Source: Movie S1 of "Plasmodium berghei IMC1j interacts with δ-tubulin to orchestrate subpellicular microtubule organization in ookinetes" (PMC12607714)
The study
The authors work with the rodent malaria parasite P. berghei. They delete or truncate IMC1j, a protein of the inner membrane complex that lies under the parasite surface, and compare the mutants with wild type through the life cycle. One stage studied is the ookinete, the banana-shaped form that develops from the zygote in the mosquito midgut.

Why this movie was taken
It is the wild-type (P. berghei ANKA) film of the ookinete gliding assay; two companion movies show the mutants. Cultured ookinetes were mixed with Matrigel, sealed under a coverslip, rested 30 min and filmed at 19 °C on a confocal microscope. Single greyscale panel, apparently transmitted light; no fluorescent marker is described. The paper does not identify the many rounder objects in the field. The methods give one frame every 20 s for 30 min, but the file has more distinct frames (about 404) than that predicts, so the real time per frame is uncertain. No clock is printed. Scale bar 5 µm.

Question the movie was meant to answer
Do wild-type ookinetes change position or shape in the gel, and if so in what manner, how fast and how far?

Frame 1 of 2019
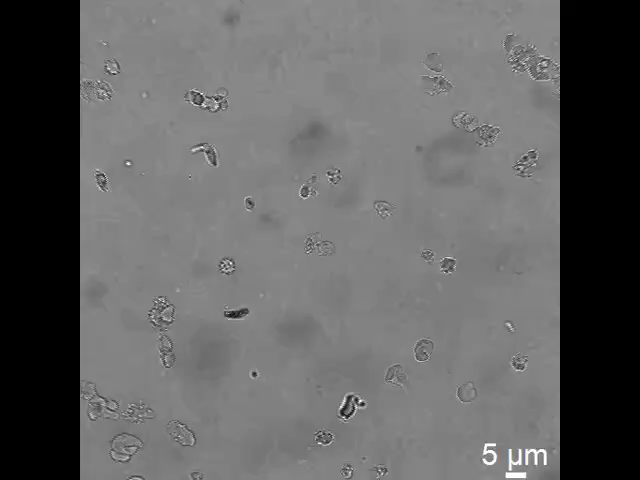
The system is the *Plasmodium berghei* ookinete, the motile stage that must leave the mosquito's blood meal and cross the midgut wall. In work on ookinetes and related zoites, gliding needs no cilia or crawling protrusions. Micronemes secrete adhesins such as CTRP onto the surface, and myosin A, anchored in the inner membrane complex (IMC), drives actin and the attached adhesins rearward, pushing the cell forward. Beneath the IMC, an alveolin network and subpellicular microtubules maintain the curved shape and resist bending. IMC1j belongs to this IMC layer, so this wild-type film sets the baseline for judging the mutants. Matrigel gives the parasites a three-dimensional matrix to grip, roughly like tissue.

At the start, a few cells have the elongated form expected of ookinetes: a sharply bent one about 9–10 µm along its arc in the upper left, a compact dark one left of centre, and a thick curved one near the bottom with a small body beside it. The shorter profiles may be tilted in the gel. The rounder, often crenated or clumped cells are probably leftover blood cells, perhaps with unconverted parasite stages, and could serve as stationary landmarks. One frame cannot show which cells are gliding, or whether the sharp bend is active flexing or a fixed shape.

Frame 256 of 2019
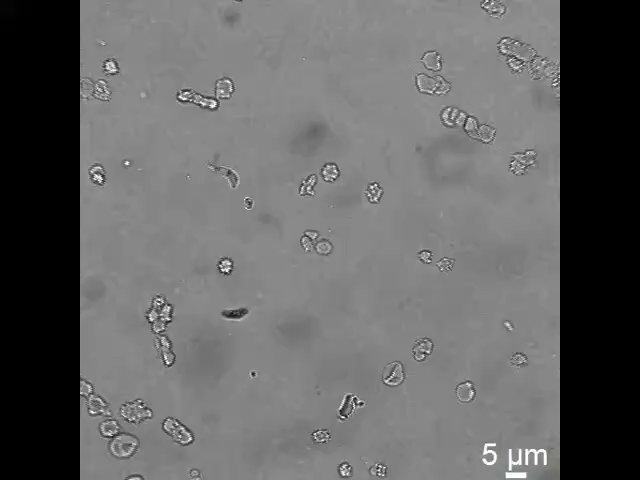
One wild-type ookinete, the sharply bent one, is gliding and turning. Its rear arm first shortened into a bend that stayed nearly fixed in the gel, while the wider end advanced. That suggests the cell slid through a turn rather than holding a fixed kink. The leading end then swung sideways and curved back, leaving the body an open arc, so the cell is flexible. Its centre moved about 7 µm while its tip covered about 10 µm along the curve, roughly one body length, or 2–3 µm/min if the file spans 30 min. Rearward transport of gripped adhesins by the actomyosin motor probably drives this. Uneven grip or cell curvature could steer it. Ookinetes elsewhere glide helically in Matrigel (PMC4286792); this fits but does not prove it.

The compact and thick elongated cells stayed put, so not every candidate glides. Blood cells can move passively: one red cell broke from the stack at the field's edge and jumped about 5 µm within a few frames before coming to rest nearby. That abrupt hop, unlike the steady front-first advance of the ookinete, shows that displacement alone is not gliding. Other blood cells changed outline, partly through refocusing.

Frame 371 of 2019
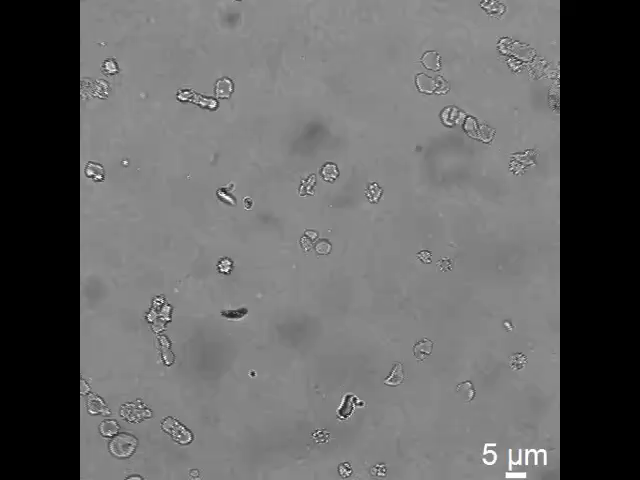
The moving ookinete keeps gliding and now seems to turn out of its plane, as expected for a corkscrew path. Its leading end first continued down the arc. The tip then became strongly refractile and the body foreshortened, while neighbouring cells looked unchanged, so the front probably tilted in depth rather than the focus shifting. The refractile front then lengthened in a new direction as the thin rear shortened toward the bend: the rear is being drawn along behind the front, more like sustained gliding than rocking in place. The curve reversing in projection fits a helix seen from the side, but one plane cannot give handedness. The cell centre moved about 5 µm, near 3 µm/min if the file spans 30 min, a minimum because depth is missed.

A separate faint streak stays behind beside the old track, perhaps debris, a gel imprint or shed material. The two other elongated cells remain still; the late outline changes in many rounder cells occur together, suggesting mainly a focus shift.

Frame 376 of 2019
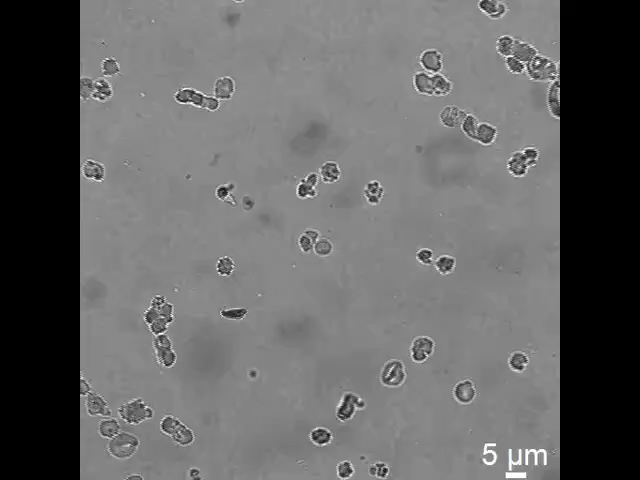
The wild-type ookinete shows no clear advance over these few frames, and the sudden change in its appearance is mainly a focal-plane shift. Almost every cell in the field swaps a bright interior for a dark one with a bright rim while its centre stays put, passing through a faint, granular look as the focus crosses it. At the earlier 3 µm/min the parasite would move only about 0.2 µm if the file spans 30 min, so this pause does not show that the motor stopped.

The new plane gives a different optical view of the same pose: a dark, rounded region at the bend, the short rear arm, and a narrow, faint front. Its parts probably lie at different depths, as expected of a curved cell turning through the gel: the front, granular like a blood cell crossing focus, is probably near the focal plane, while the bend, strongly refractile before and dark now, lies away from it. The two other elongated cells remain in place.

Several former crescents now appear as whole, roughly 6 µm discs, fitting mouse red cells.

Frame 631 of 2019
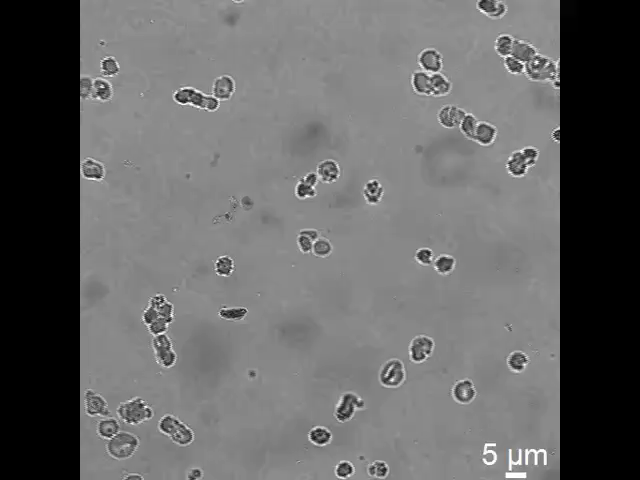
The ookinete keeps gliding round its turn, feeding its whole body out of a refractile bend into a front that lies near the focal plane. The front is a pale, granular outline that lengthens past the small round body and then curves back to the other side. Meanwhile the dark bend shrinks step by step almost in place until it is gone. Neighbouring cells keep their look, so this is not refocusing. The dark spot is probably the part still tilted away from the focal plane, and it vanishes as the last of the rear is drawn through. The tip travels about 9 µm along this curve, near 2.4 µm/min if the file spans 30 min, and the rear follows the front's track.

The pale outline is best read as the cell itself: it stays joined to the shrinking bend, advances at its far end, and carries a few dark grains, perhaps haemozoin. A thin, transparent cell loses contrast near focus, as the blood cells did while the focus crossed them. Shed membrane, disturbed gel or lysis would not explain an ordered transfer of length from rear to front.

The two other elongated cells stay put. An elongated body slips out at the field's edge, but its identity and cause of movement are unclear.

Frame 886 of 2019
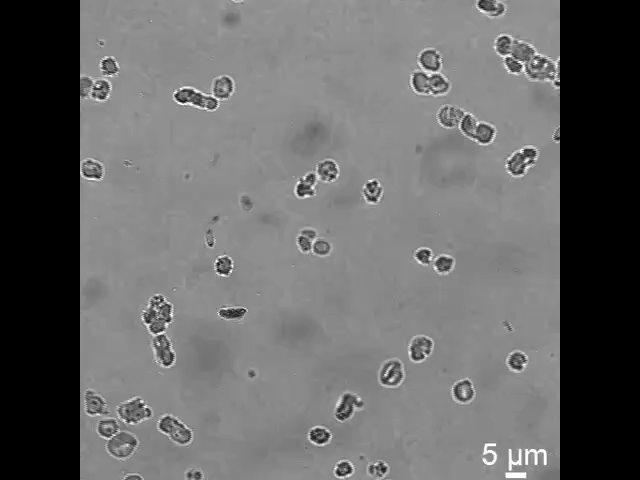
The ookinete is still gliding, its pale, granular body now moving as one unit close to the focal plane. Both ends travel together: the front extends and curves toward the crenated cell while the rear withdraws from beside the small round body. The rear ends within about 3 µm of where the front began, so the cell follows its own track, consistent with motor-driven sliding through the gel. Its tip advances about 7 µm, nearly one visible length, or almost 2 µm/min if the file spans 30 min.

The front then gains a dark interior and a bright rim while neighbours keep their appearance, so that part is probably tilting away from the focal plane again, as the previous bend did. Alternation between in-plane gliding and out-of-plane tilts fits a corkscrew path, though handedness stays unreadable. Dark grains move along with the body as it advances, as haemozoin inside a cell would. The two other elongated cells remain still.

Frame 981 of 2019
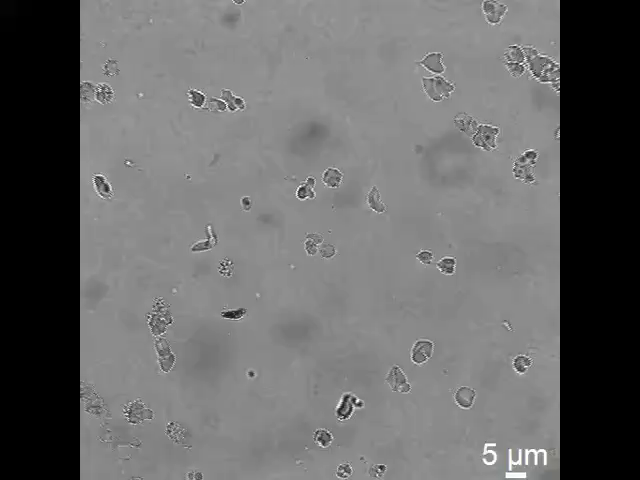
The ookinete is gliding through another sharp turn, and a change of focal plane now shows it whole. First it shrank to a dark round spot with a thin tail, with little sideways progress: its front was probably pointing steeply in depth, as at the previous such spot about 13 µm back along its course. When the whole field refocused, an elongated body gained contrast at that site, confirming that the faint trace was an intact cell. Its front then swung away from the crenated cell, reaching about 5 µm beyond the bend while the rear arm shortened by about 1.5 µm. The body, about 10 µm along its arc, again feeds through a nearly fixed bend, as motor-driven sliding would produce. The rear arm is bright and the front dark, so they probably lie at different depths. A gap or stiff spot in the gel, or the cell's own twist, may set the turn; the IMC and cytoskeleton evidently permit it.

Late on, many blood cells suddenly shift the same way, some by 1–2 µm, and become angular or pointed, one trailing a tether, while small specks and the two still ookinete-like cells barely move. The focus holds steady through this jump, so brief flow or gel strain probably pulled on these soft cells, and such passive shifts must not be counted as gliding.

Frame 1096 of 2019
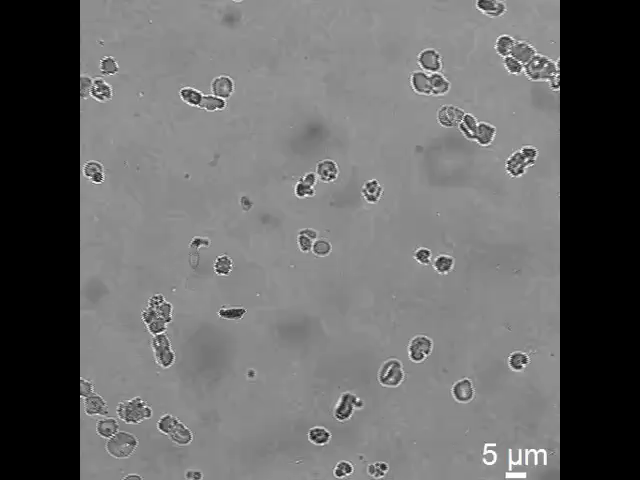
The ookinete keeps gliding and reverses its curvature, so its bends are not one fixed body shape. The short rear arm feeds through the previous turn until the cell is nearly straight. The leading end then swings past the crenated cell, several micrometres clear of it, and a new bend opens in the opposite sense as the rear follows. Both ends advance about 5 µm, near 3 µm/min if the file spans 30 min. The optics reverse with the bend: the rear arm was bright and the front dark at the old turn, whereas now the front turns bright and the rear dark while the focus is still steady. The two ends have therefore probably swapped depth, which supports a corkscrew path over a purely sideways zigzag, though steering within the gel could contribute. The IMC and cytoskeleton must therefore yield in both directions. The whole field refocuses only later.

The pulled blood cells recover early: points retract and a crescent rounds up without a change of focus. This supports a brief strain, with their elastic membrane skeleton probably restoring shape. Most settle back together, while the two other ookinete-like cells stay put, so the gliding is not drift.

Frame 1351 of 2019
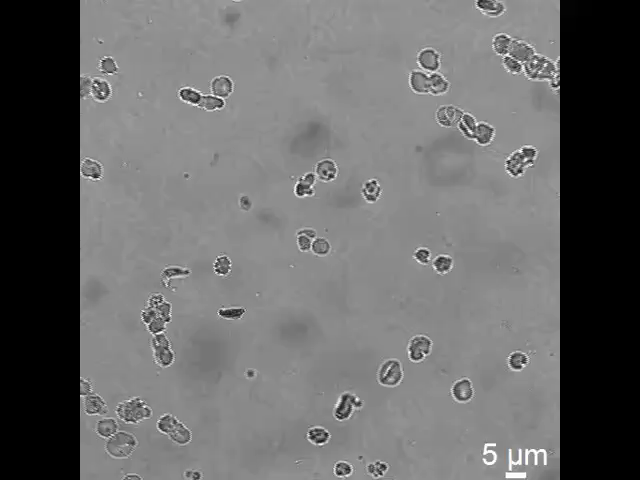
The ookinete keeps gliding, now in a burst followed by a near-stop. It follows its front out of the old turn: the rear arm shortens to a dark spot at the bend, the front tilts away from the crenated cell, and the whole body is then drawn through into a nearly straight rod. Both ends advance about 4 µm in that burst, then hold almost still before the leading end hooks the opposite way, lengthening the visible body while the rear barely moves. The cell centre travels about 8 µm, near 2 µm/min if the file spans 30 min, with the burst perhaps three times faster.

Alternating bends again fit a corkscrew path in projection. Their regularity probably reflects body geometry and motor direction more than obstacles, but the hook next to a blood-cell clump keeps obstacle steering open. The pause could mean weak grip, a gel barrier or movement in depth.

The two other ookinete-like cells stay put. Earlier averages of 2–3 µm/min probably hid similar unevenness.

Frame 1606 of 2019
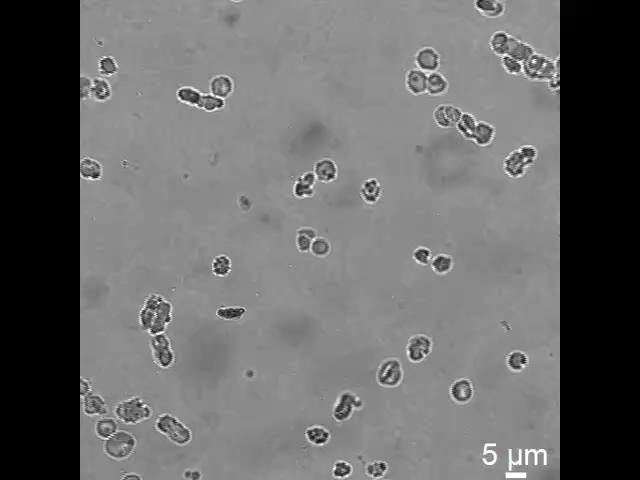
The ookinete ends its pause and glides front-first into the neighbouring blood-cell clump, so the near-stop was not exhaustion of the motor. The rear arm feeds through the old turn until only a dark spot remains there, while the faint, granular front extends toward the clump. The front then bends sideways where it meets the outer blood cells, sharpens again, and follows their margin with the thin rear trailing. The rear reaches roughly the front's starting site, meaning about one body length travelled, near 3–4 µm/min if the file spans 30 min.

The tail finally slips in as well, leaving a long, curved profile along the clump's outer side. The parasite is probably beside, above or below these cells; one projection cannot show contact or entry, and ookinetes are not known to invade red cells. The changed clump outline may be overlap or gentle displacement.

Turning along the clump strengthens obstacle steering, though another bend reversal still fits a corkscrew path. The two other ookinete-like cells stay put.

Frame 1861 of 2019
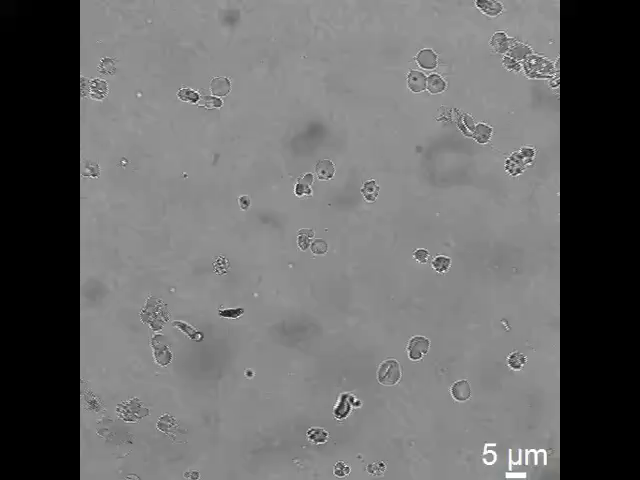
The ookinete glides back out of the blood-cell clump, so the clump deflected or briefly hid it but did not trap it. At first it shows only as a dark bulge working down the clump's outer margin to its lower end. Then a narrow tip appears at the lower margin, on the side facing the compact still cell, and the body follows front-first, curving first one way and then the other into open gel until an 8–9 µm slender cell is clear. The tip covers about 9–10 µm after emerging, near 4 µm/min if the file spans 30 min, so sliding under or around other cells costs it little speed.

The blood cells hold their places and the clump looks intact, which supports passage beside, above or below them rather than through them. Late on, the rear arm, first a faint line reaching back to the clump, is drawn out and gains contrast, so the cell is probably changing its tilt relative to the focal plane, as on a corkscrew path. Its front ends in a refractile spot, again suggesting a tip turned in depth.

A refocus midway explains the granular look of many blood cells. The two other ookinete-like cells stay put.

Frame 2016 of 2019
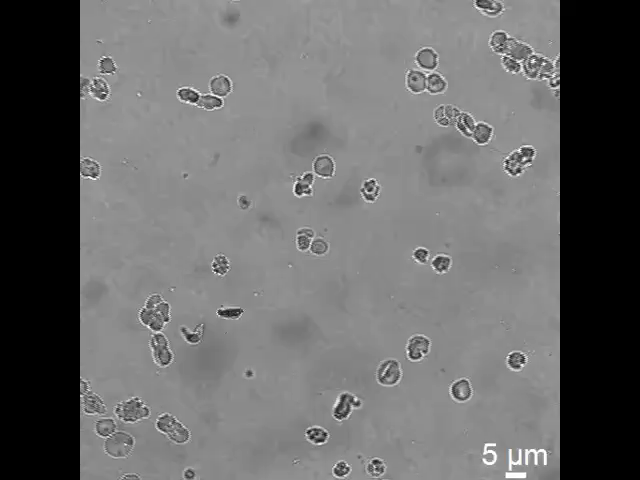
The ookinete ends the film in another sharp turn, still gliding but slowly. The refractile spot at its tip was the start of this turn: the front hooks from that site toward the compact still cell and lengthens into a thin arm while the rear arm shortens. Tip and rear each shift about 2.5–3 µm, roughly 1 µm/min if the file spans 30 min, with the bend almost fixed. The cell, still about 9 µm along its arc, is therefore being fed through a turn, probably by the same rearward adhesin transport. No neighbour visibly blocks it, so this turn favours intrinsic curvature or uneven grip over deflection by cells, though unseen gel structure could contribute.

A midway refocus resolves the clump as several intact, outlined cells, so the passage left no visible damage. The two other ookinete-like cells stay put. In this film, one wild-type cell glides persistently but unevenly, bending both ways; corkscrew motion is supported, but its handedness remains unresolved.

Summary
The wild-type ookinete moves by gliding. In related zoites, myosin A anchored in the inner membrane complex drives adhesin-bound actin rearward, while the underlying cytoskeleton maintains shape. This film shows motion, not those molecules. Times assume a 30 min file.

One ookinete advances front-first around its first bend (frames 1–256, 0–4 min). Its tip tilts in depth before frame 371 (about 5 min). It then glides on as a pale, granular body near the focal plane, where a thin cell has little contrast (631–886, 9–13 min), and turns sharply again by frame 981 (15 min). It straightens and reverses its curve by 1096 (16 min). It bursts forward and stalls before 1351 (20 min), passes along or within a blood-cell clump around 1606 (24 min), emerges by 1861 (28 min) and is turning again at 2016 (30 min).

Two other ookinete-like cells stay put. Blood cells move only passively. One red cell jumps from a stack before frame 256. At 981 many shift together and deform within moments while focus is steady, then recover by 1096, as brief flow or gel strain would cause. Refocusing separately changes outlines at other times, as at 376.

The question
Yes, at least one wild-type ookinete changes both position and shape. The film answers this clearly for movement, but only partly for manner and speed. Between frames 1 and 2016 it ends about 44 µm from its start, more than four body lengths. Its tip follows a winding path of about 85 µm, a minimum because depth is missed. That is about 3 µm/min over 30 min, but nearer 0.6 µm/min if each of about 404 distinct frames took 20 s. Published Matrigel averages are about 6–10 µm/min (PMC4286792) and, in a similar 19 °C assay, about 14 µm/min (PMC11708024). So either this cell is slow or the film covers less time than assumed. It follows its front through sharp bends (981), reverses curvature (1096) and moves unevenly (1351). Out-of-plane turns recur about 13–14 µm apart early on (1–981), close to the 12.6 µm helical pitch measured elsewhere (PMC4286792), and its ends swap depth as the bend reverses (981–1096). This supports a corkscrew path without proving handedness. One moving cell cannot represent the population.

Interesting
1. The body feeds through bends that stay nearly fixed in the gel (256, 981, 2016). Local grip, a narrow gel passage or intrinsic curvature could set the bend; the regular spacing favours the cell's own twist. I am confident of the pattern, unsure of its cause. Imaging in 3D with fluorescent beads in the gel would reveal local forces and gaps; comparing IMC1j mutants would test the role of the cell's skeleton.

2. The ookinete follows the outer margin of a blood-cell clump and emerges without visible damage to it (1606–2016). It may slip between cells or pass above or below them; deflection is plausible but unproven. Confocal stacks with labelled membranes would distinguish these routes, and repeated encounters would test for deflection.

3. Two ookinete-like cells never glide while one does. They could be immature, dead, poorly attached or not ookinetes; confidence in their stillness is high, in the cause low. A surface marker such as P28, a viability dye and tracking many cells would separate these, and show whether wild-type motility varies enough to affect mutant comparisons.

